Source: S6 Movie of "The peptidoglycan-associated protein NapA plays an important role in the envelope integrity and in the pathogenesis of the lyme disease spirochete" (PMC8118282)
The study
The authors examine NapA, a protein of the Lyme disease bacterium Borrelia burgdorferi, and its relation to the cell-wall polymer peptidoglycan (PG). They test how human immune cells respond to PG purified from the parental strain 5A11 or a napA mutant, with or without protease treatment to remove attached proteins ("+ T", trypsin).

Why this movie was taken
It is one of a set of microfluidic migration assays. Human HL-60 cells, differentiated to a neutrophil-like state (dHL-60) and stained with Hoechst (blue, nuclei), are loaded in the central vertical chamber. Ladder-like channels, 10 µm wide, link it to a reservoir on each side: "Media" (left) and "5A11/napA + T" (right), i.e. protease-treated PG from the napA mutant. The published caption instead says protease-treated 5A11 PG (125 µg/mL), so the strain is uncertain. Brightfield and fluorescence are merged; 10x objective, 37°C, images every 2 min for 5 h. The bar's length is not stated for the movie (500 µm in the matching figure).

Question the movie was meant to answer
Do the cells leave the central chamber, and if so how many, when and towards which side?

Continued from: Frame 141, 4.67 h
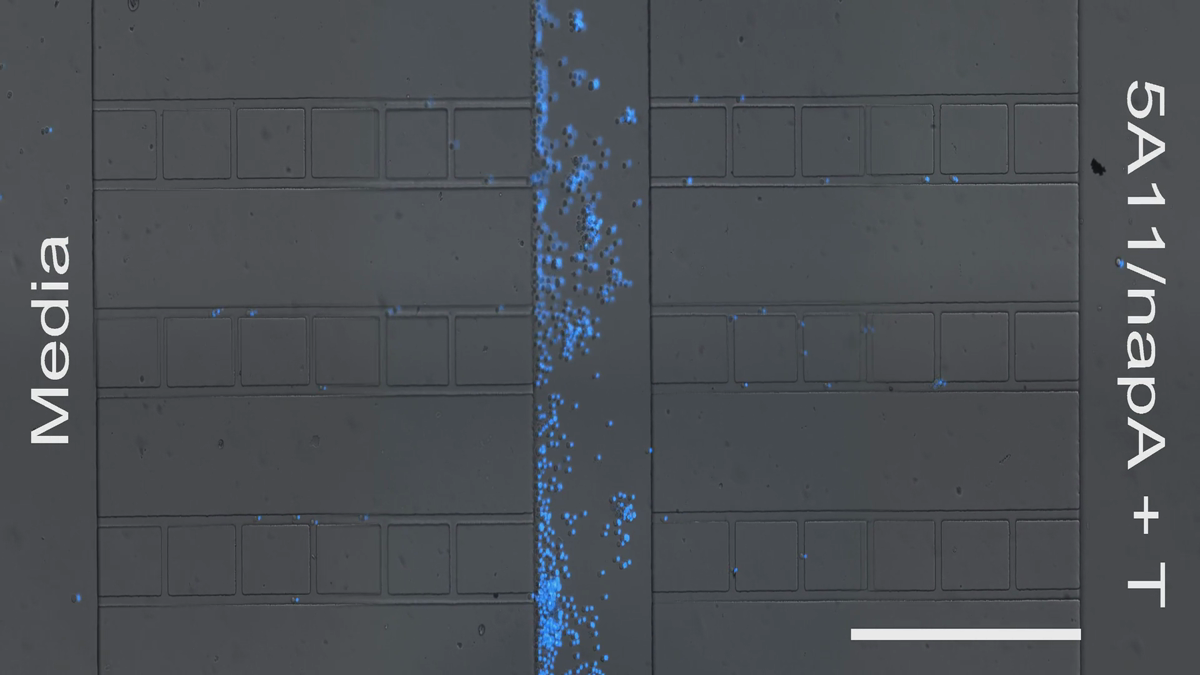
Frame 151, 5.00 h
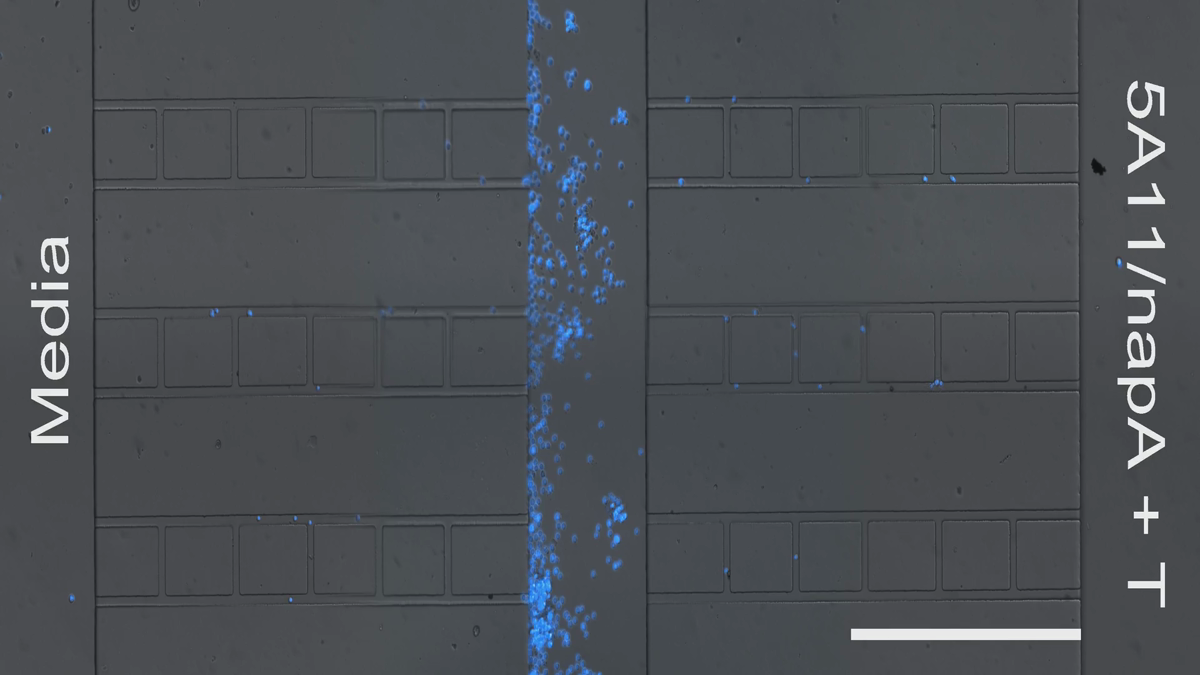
The dHL-60s end the assay almost motionless, with no new exits: about seventeen remain in the PG-side ladders and fifteen on the media side. The inward-moving cell in the lowest PG-side ladder shown has now left its channel and re-entered the central chamber. If the bar is 500 µm, it covered the last stretch at about 4 µm/min, paused at the mouth for some eight minutes, then moved off at roughly 6 µm/min, partly along the chamber, ending about 20 µm inside the wall. A pause followed by a faster turn while nearby clumps stay put fits crawling better than passive inflow, though flow along the chamber could also carry a freed cell and late defocus blurs its position. One cell in the uppermost PG-side ladder also creeps inward at about 1 µm/min; most neighbours and the exited PG-side cell stay put. Chamber groups gain no recruits.

Over five hours, cells entered both ladders similarly, mostly within the first hour, and only about one per side reached a reservoir. This argues for early undirected motility rather than attraction to trypsin-treated PG. Without a visible gradient or an attractant control in this movie, weak delivery of PG or fading cell responsiveness cannot be excluded.

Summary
DHL-60s crawl by coupling a protrusive actin front to a contractile rear, and external gradients normally orient them. Here they showed a brief, two-sided burst of exploration that then faded. At 0.00 h nearly all were in the central chamber, with a few already in the PG-side ladders. Within the first hour just over twenty occupied each ladder set, with leaders moving at roughly 15–20 µm/min if the bar is 500 µm. One cell entered the PG reservoir by about 0.9 h, and one crossed into the media reservoir at about 1.5 h.

Ladder numbers then plateaued as cells turned back. Speeds fell from about 1.5 h; PG-side ladder cells were nearly still by 2.0 h and media-side cells by about 3 h. Later movement was slow and almost all inward, leaving about seventeen PG-side and fifteen media-side at 5.00 h. The central chamber briefly filled to about 550 cells near 0.7 h and emptied to about 250–320 by 0.8 h, probably through flow along it. Its remaining cells gradually gathered toward the media-side wall. Clusters gained no visible recruits, so swarming is unsupported.

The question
Yes, but few cells left, early and without a clear preference. Just over twenty occupied each ladder set by 0.97 h, yet only about one per side reached a reservoir: PG at about 0.9 h, media at about 1.5 h. No later exits were visible, and some ladder cells returned, including one re-entering the chamber by 5.00 h. Cells already in the media reservoir at 0.00 h were probably loading strays.

The movie answers number, timing and side fairly clearly for the visible field. Sister movies help: fMLP drew about 90 cells into its reservoir and left the media side nearly empty, so a strong attractant can act in this device, while media on both sides gave few, two-sided entries as here. The other trypsin-treated PG, labelled 5A11, held about 40 cells on its PG side against about 10, with some ten in its reservoir. So the polymer shown here drew no comparable response, in one field per condition. The strain remains uncertain, because labels and captions are swapped in all four PG movies. PG delivery is not shown, and cells were lost along the chamber.

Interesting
1. Ladder cells slow and then stop on both sides. The same fading between roughly 1.5 and 3 h occurs with media alone and with fMLP, so it is probably not caused by PG; fading polarity, receptor desensitisation or declining health could explain it. Here the PG side stopped earlier, which could be chance in some seventeen cells. Adding fMLP late, with a viability dye and an actin reporter, would separate unresponsive from dying cells.

2. Late movers head inward from both sides: eight ladder cells shifted inward by more than 20 µm after 3 h and none outward. A similar bias appears in the movie labelled untreated napA PG but not with fMLP. They could be responding to a cue from the crowded chamber, such as leukotriene B4, or drifting on weak inflow, although strays in the media reservoir creep away from the ladders. I am fairly sure of the direction, unsure of the mechanism. Tracer beads would reveal flow; leukotriene B4 receptor blockade and sparser loading would test a cell-derived cue.

3. Chamber cells shift from an even spread to about 80% in the media-side half by the end. Repulsion from PG is conceivable, but with media on both sides the cells also pile up along one wall, so bulk displacement, settling or a tilt is likelier. The asymmetry itself is clear. Swapping the reservoirs and tracking beads would distinguish these.

